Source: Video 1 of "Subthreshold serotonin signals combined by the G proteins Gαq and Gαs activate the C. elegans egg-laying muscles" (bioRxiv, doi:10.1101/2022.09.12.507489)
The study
The authors ask how signals from several G protein coupled receptors, including the serotonin receptors SER-1 (coupled to Gαq) and SER-7 (coupled to Gαs), are combined in the egg-laying muscles of the nematode C. elegans.

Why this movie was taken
Gαs acts by switching on adenylyl cyclase, which makes cAMP. To imitate this with light, a photoactivatable adenylyl cyclase (PAC) from Beggiatoa was expressed in the egg-laying muscles (unc-103e promoter) of lite-1(ce314) mutants. The movie shows one such adult, 24 h after late L4, free to crawl on a standard agar (NGM) plate, seen through a dissecting microscope as a single greyscale view. The plate is backlit by dim white light; about 3 s into the video, blue light (470 ± 20 nm, 18.2 mW/cm²) is turned on. Camera exposure was set so that the blue light is visible on screen. An mCherry marker was used to select animals; no fluorescence channel is described for the movie. No scale bar or clock is seen in the two frames checked; frame rate and playback speed are not stated.

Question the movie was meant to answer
Does the worm do anything different once the blue light is on, and if so what, where and how soon?

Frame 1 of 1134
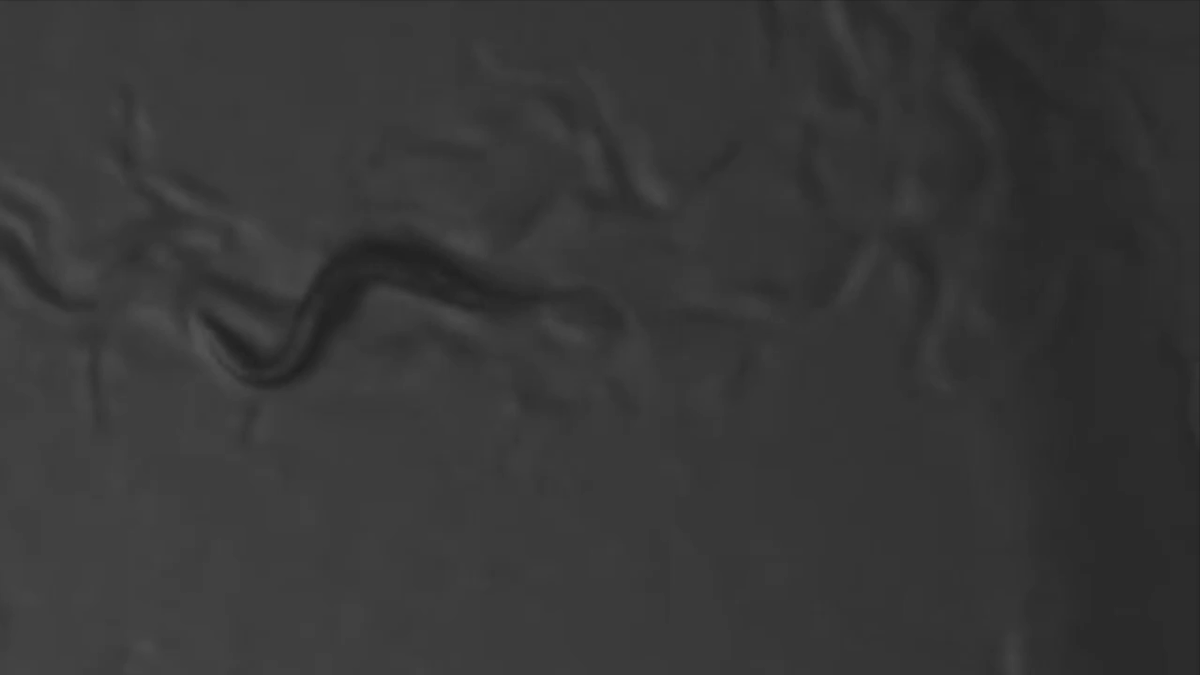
The egg-laying system of this adult hermaphrodite is at its pre-stimulus baseline: the plate is still dim, so the PAC should be making little cAMP, although slight dark activity can't be excluded. Fertilized eggs wait in the uterus, mid-body, until the vulval and uterine muscles contract together, opening the vulva and squeezing eggs out. From other work, the HSN neurons start active bouts by releasing serotonin and neuropeptides onto these muscles, separated by quiet periods of many minutes. Serotonin acts there through SER-1, via Gαq, and SER-7, via Gαs and adenylyl cyclase. Blue light will bypass the neurons and the receptor, raising cAMP directly in the muscles, and so test whether this branch alone can trigger laying. The lite-1 mutation removes the main photoreceptor for light avoidance, so a response is less likely to be simple escape.

The worm holds a smooth S-shaped bend, the posture of normal crawling, with body-wall muscles shortened on alternating sides; one frame cannot show whether it is moving. One end tapers finely and is probably the tail. I see no clear egg beside the body, only tracks in the plate surface, and neither the vulva nor eggs inside can be resolved, so the uterine egg load is unknown.

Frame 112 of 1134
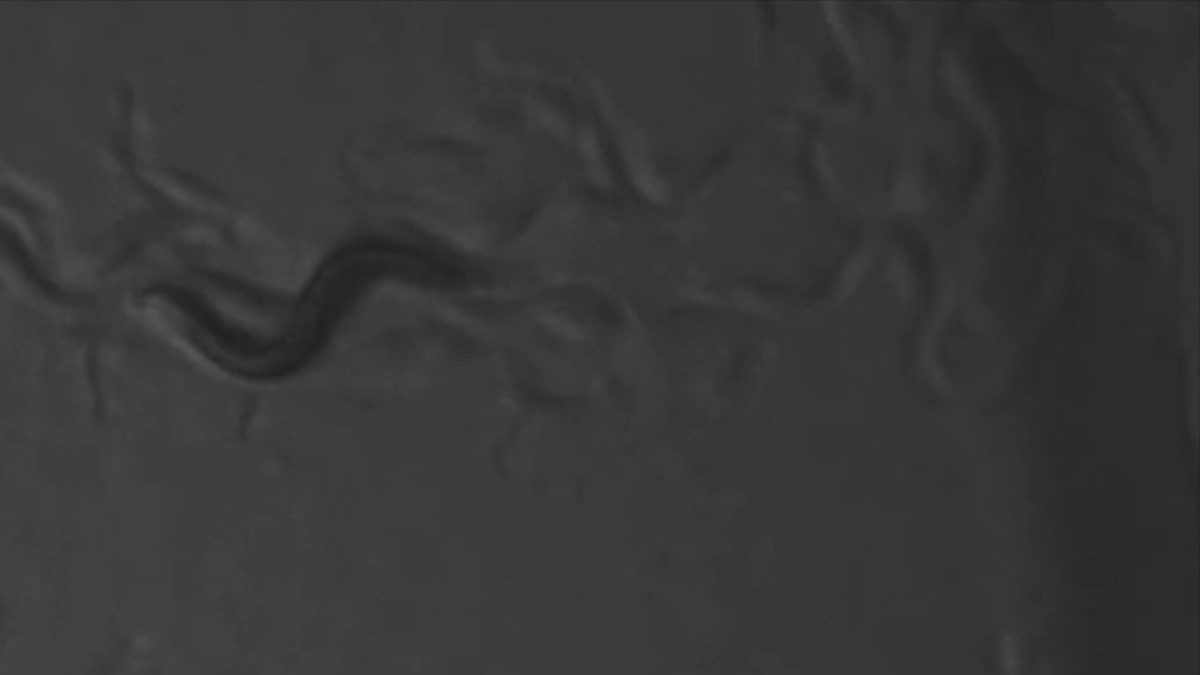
The worm's locomotor circuit is still running undisturbed, and the egg-laying muscles show no output. The background brightness has not risen, so the blue light is not yet on and PAC should still be nearly inactive; everything here is baseline.

The worm first glides forward by a fraction of its body length, with the tapered end trailing, which supports that end being the tail. Its bends stay almost fixed on the agar while the body slides through them. That is ordinary crawling: the body-wall muscles pass each contraction backward along the body while the agar resists sideways slip. The worm then pauses and, by the current frame, has slipped back slightly along the same path, probably a brief reversal. Such stops and reversals are common in freely moving worms, so a similar pause after light onset would not by itself show a cAMP effect. No new egg appears beside the mid-body.

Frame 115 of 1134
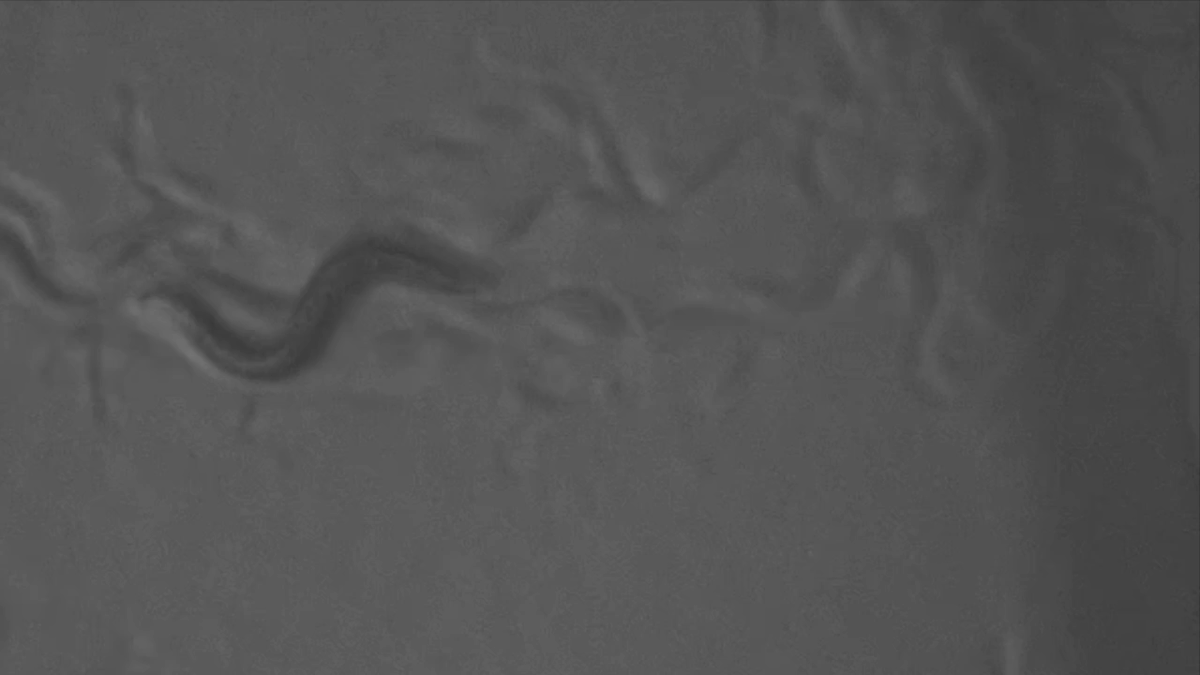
Blue light has just reached the egg-laying muscles, so this is time zero for the cAMP stimulus: the whole plate brightens between these two frames. PAC's light-sensing domain holds a flavin that absorbs blue light. In other cells, cAMP-gated currents driven by this cyclase peak a little over a second after a brief flash, while protein kinase A activity climbs more slowly (PMC8522238). Probably, then, cAMP has only begun to rise in the vulval muscles, and its targets have had little time to alter calcium entry or contraction.

The worm shows no new response yet, and no egg lies beside the mid-body. The locomotor circuit is still in the small reversal that began roughly eight frames before the light: head and tail slip back together along the track by under 1% of body length, with no sudden startle. Because it started in the dark, this backward slip is not a reaction to the light. Only three frames have passed, about a tenth of a second, so the silence says nothing yet about whether cAMP can drive laying. The paler body reflects the added light, not a change in the tissue.

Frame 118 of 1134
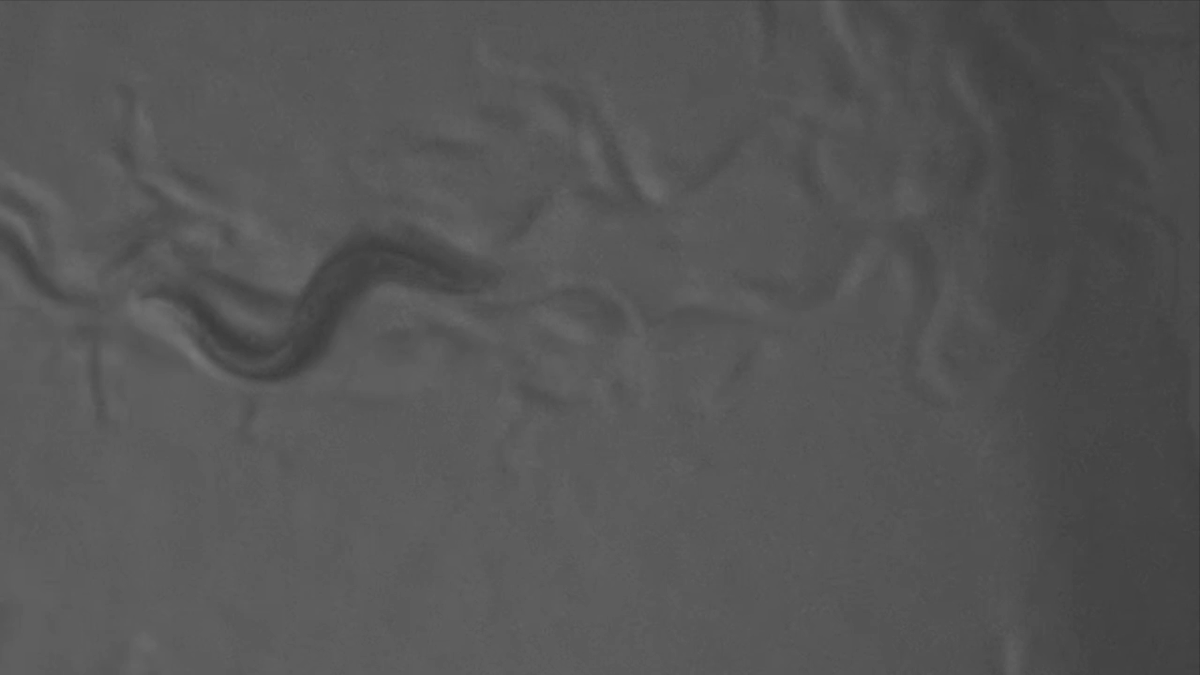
The egg-laying muscles still give no visible output in the first moments of blue light, and no egg appears beside the mid-body. The light stays on, so PAC is probably making cAMP continuously, but another three frames, again about a tenth of a second, is little time for it to build up and act through its targets.

This silence fits an enzyme-driven signal. In other work, light-gated channels such as channelrhodopsin depolarize muscle directly and can evoke contraction within a fraction of a second; a cyclase has to accumulate a messenger first. It can't yet separate a slow response from none, and the vulva is too poorly resolved to exclude small twitches. The small reversal that began before the light comes almost to rest over these frames, with the body-wall muscles holding the same S-bend. Its end so soon after light onset is probably coincidence, since short reversals stop by themselves, and there is no rapid startle.

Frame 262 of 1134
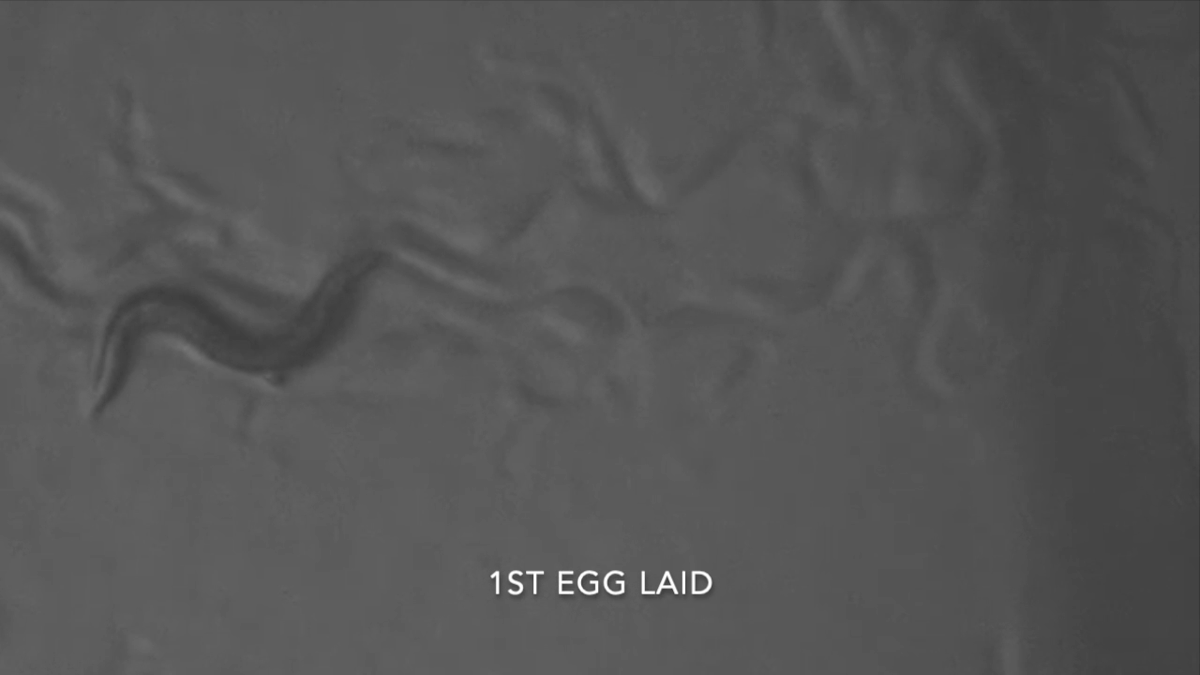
The egg-laying muscles have now produced their first output: a small egg lies against the outer flank of the mid-body bend, where the vulva should be, and the caption confirms the first egg laid. It comes out at about frame 249, roughly 135 frames after light onset, or about 4.5 s at 30 frames per second. That lag fits cAMP accumulating over seconds and probably raising vulval muscle excitability and calcium entry until the muscles open the vulva. The lag alone does not identify cAMP, because worms with light-activated HSNs also lay within a few seconds (PMC6363226). The contraction itself is not resolved. The HSN neurons are intact, so one egg cannot rule out a spontaneous event, although the timing suggests the light drove it.

The worm stays paused for roughly the first half of the interval, then crawls forward, head first along its track with the tapered tail trailing and the bends nearly fixed on the agar. Crawling starts well before the egg and drops to about half its speed once the egg is out. In other work the VC neurons slow locomotion briefly around egg release (PMC5142809), which may contribute here.

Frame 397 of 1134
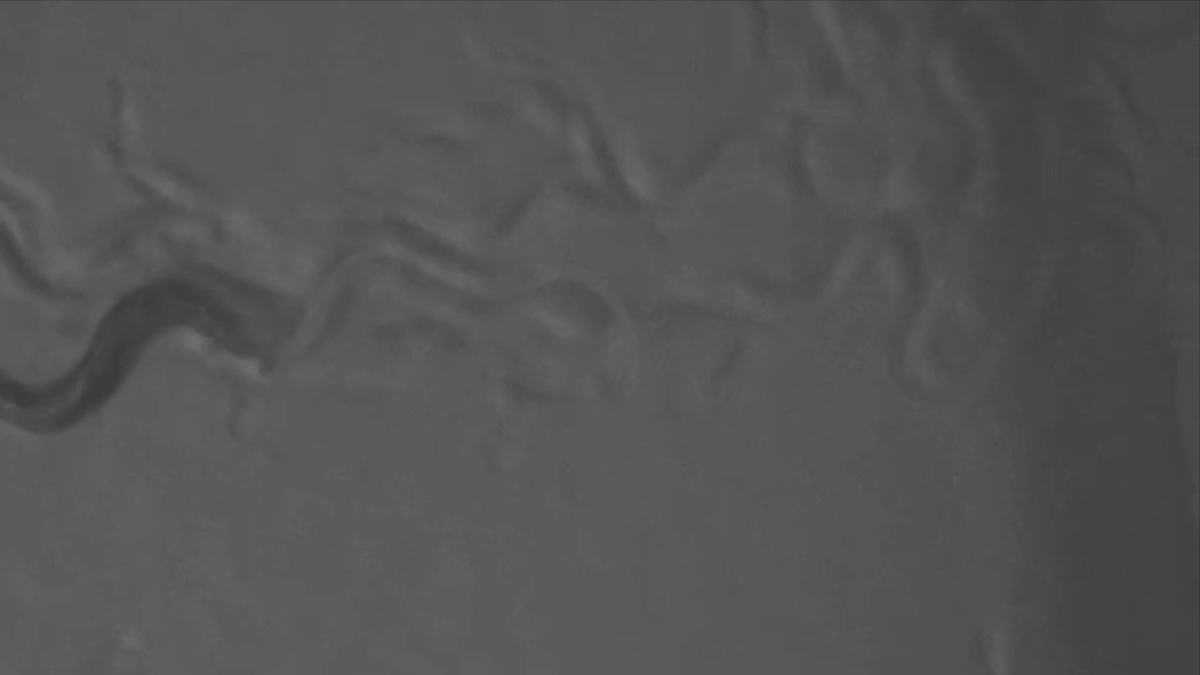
The egg-laying muscles have fired again: a second egg comes out at about frame 337, 88 frames after the first, a shorter wait than the roughly 135 frames from light onset to egg one. Sustained light probably keeps cAMP high enough for repeated openings. Two eggs about 3 s apart strengthen the case for a light-driven response, but spontaneous bouts also cluster, so this worm alone cannot exclude one.

The worm creeps to a stop soon after egg one, rests for a little over a second, and is sliding forward again when egg two appears. Egg one stays on the agar while the vulva moves ahead, so egg two is set down separately, about a tenth of a body length farther forward. The animal then speeds up into a sustained forward glide, leaving both eggs on the agar near its tail. In other work, VC-related slowing is brief and locomotion recovers right after egg release (PMC5142809); the quick departure after egg two fits that, while the longer rest after egg one may be an ordinary pause.

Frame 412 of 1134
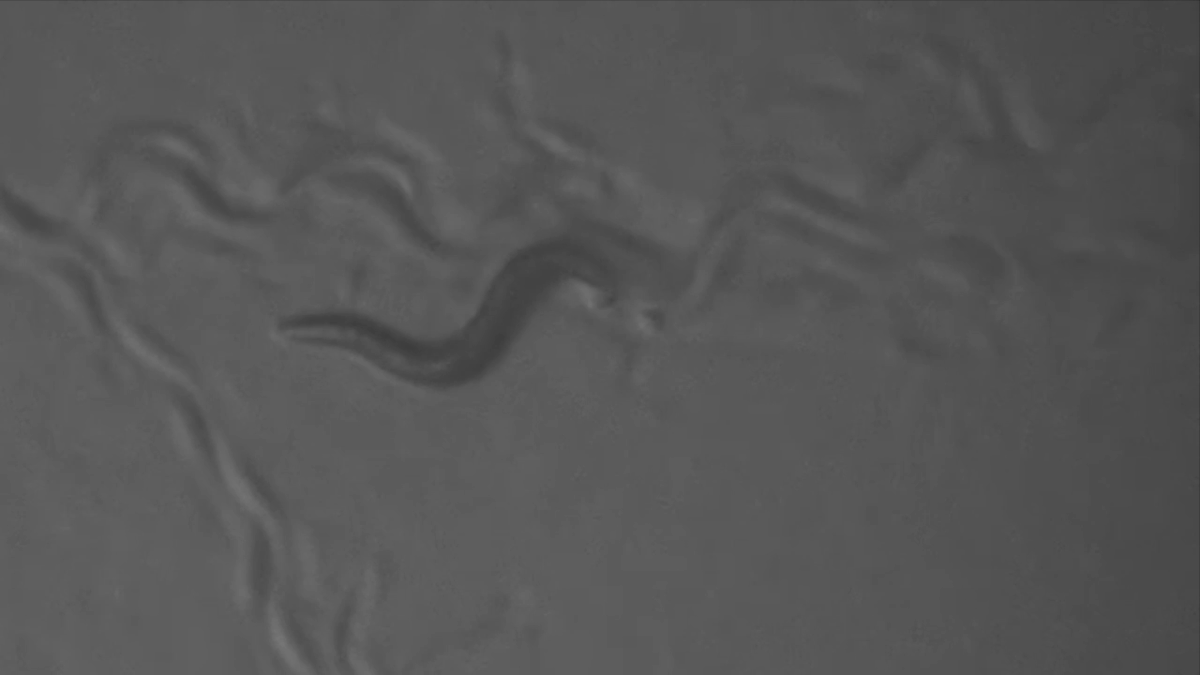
The egg-laying muscles show no new output over these 15 frames, so the count stands at two. The light stays on and PAC is probably still raising cAMP. About 75 frames have passed since egg two, still less than the wait before either egg, so this silence doesn't mean the drive is fading. Each expulsion needs an egg positioned at the vulva as well as coordinated contraction, and cAMP probably makes contraction more likely rather than holding the vulva open.

The worm itself crawls only slightly: its large jump comes from the plate being moved, since the old tracks shift with it. Measured against them, the bends stay nearly fixed while the tail draws clear of egg one on the agar. Egg two, pale-edged, still touches the tail region.

The leading end now shows a pale central streak, possibly the pharynx, which agrees with the direction of crawling in marking it as the head.

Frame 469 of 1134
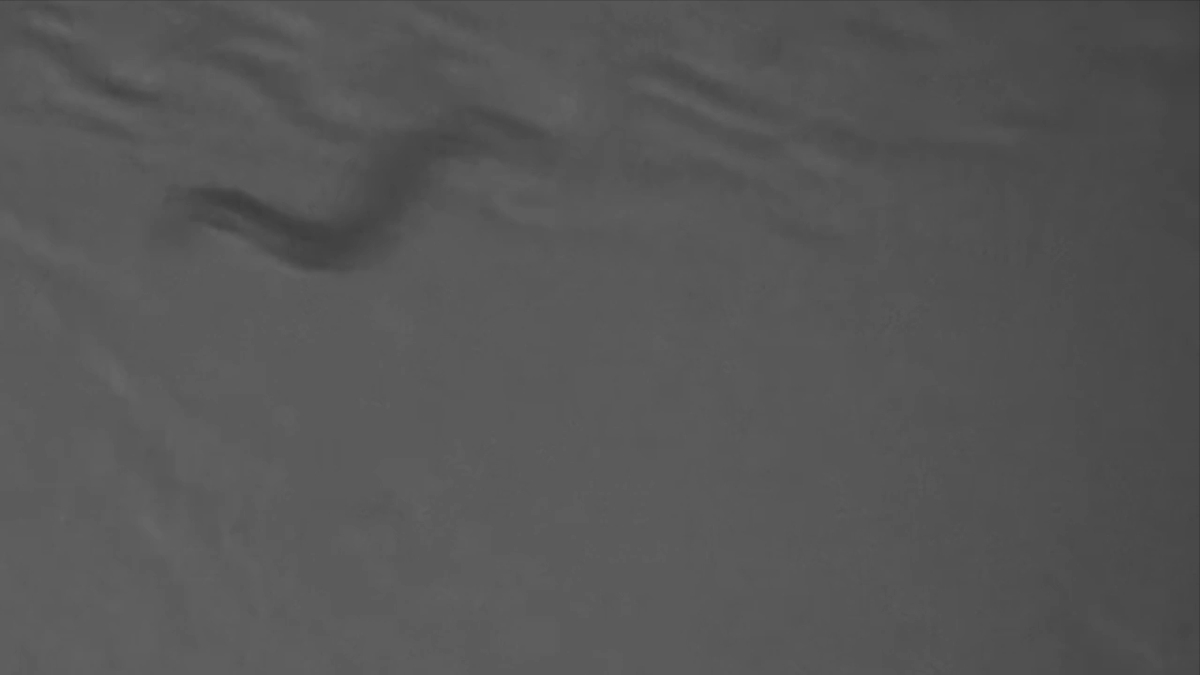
The egg-laying muscles give no further visible output through the last sharp view, two frames before this one. Only the two eggs lie beside the tail region, now well resolved as separate small bodies, matching the count. The current frame is too blurred by plate movement to show another egg.

The silence since egg two, about 130 frames, has now outlasted the gap between eggs one and two and roughly equals the wait from light onset to egg one. cAMP therefore doesn't force laying at a fixed rate. The next egg may still have to reach the vulva, the muscles may be between contractions, or the drive may be weakening; this movie can't yet choose.

The worm's crawling has almost stopped: its bends keep their place against the eggs and old tracks, so its jumps across the view are plate shifts. The head keeps moving, swinging from straight ahead toward the vulval side, so head and neck muscles steer while the rest of the body waits. With no egg visibly emerging, this pause is not clearly tied to laying, and the worm also paused before the light.

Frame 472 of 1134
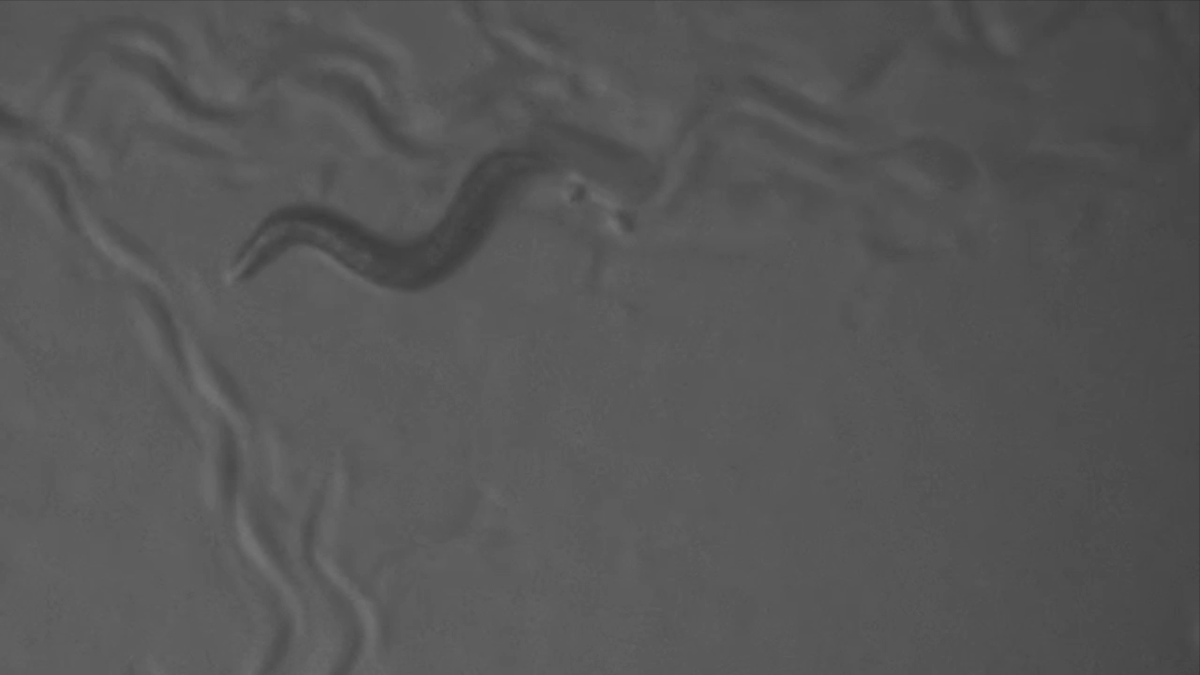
The egg-laying muscles have added no visible output. With the plate steady again, the same two small bodies, probably the eggs, lie beside the rear part of the worm, and no third has appeared along the mid-body. This also settles the last blurred view: no new egg was hidden there. Three frames, about a tenth of a second if playback is real time, are too few to show whether the cAMP drive is persisting or fading.

The sharper view helps with the animal's orientation. The leading end has a pale axial streak that gives way to a darker body, as expected where the pharynx meets the gut, so it is more securely the head. The probable eggs, which must leave through the mid-body vulva, now lie farther back, which fits forward crawling since laying. The body-wall muscles hold their bends, with no detectable crawling between the sharp frames.

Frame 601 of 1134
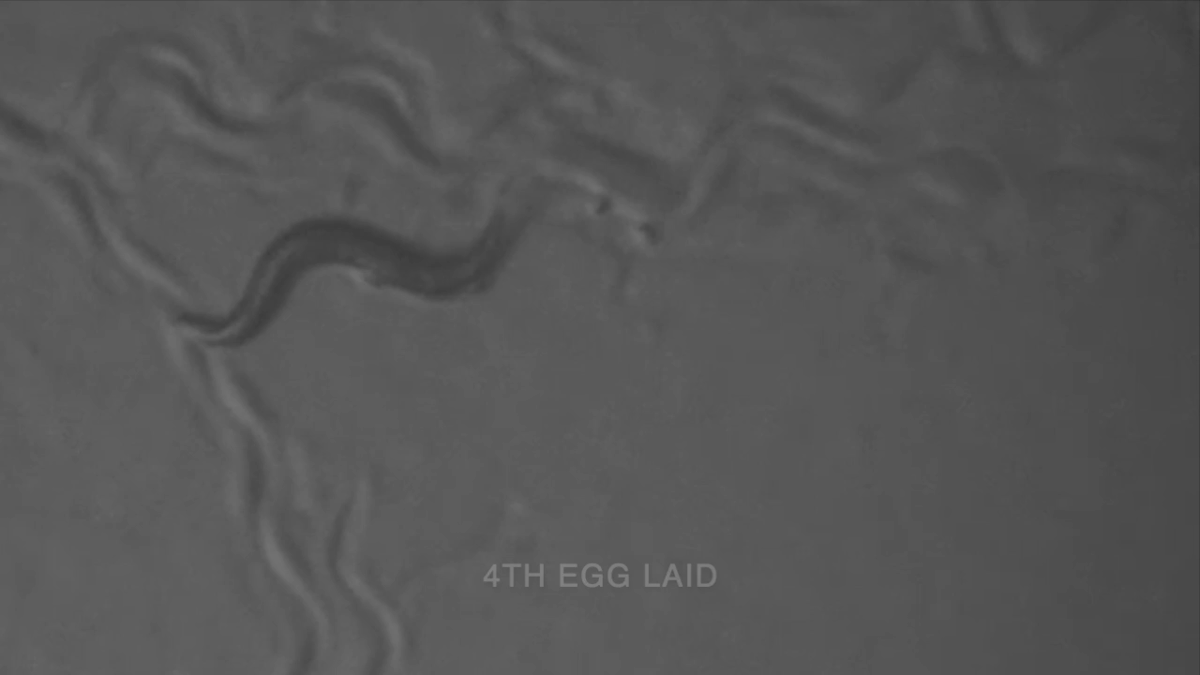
The light-exposed egg-laying muscles fire twice more, so the lull after egg two was a gap between expulsions, not a drive that had faded. The third egg pushes out from the mid-body flank at about frame 479, some 142 frames after the second. The fourth emerges from the same flank at about frame 595, roughly 117 later. Sustained cAMP probably keeps the muscles excitable, while contraction timing and the next egg reaching the vulva set these uneven gaps.

The worm stays nearly still around egg three, then crawls forward. That egg stays fixed on the agar while the vulval region slides ahead, so the fourth comes out farther forward along the track, with the worm still moving. Laying therefore doesn't require a halt here, though a brief VC-related slowing could be missed. Four eggs within about 16 s of light favour a light-driven response: a natural active state usually yields 3–5 eggs over about 2 min (PMC5142809). One worm still can't exclude an unusually dense natural bout; a no-light or no-PAC control is needed.

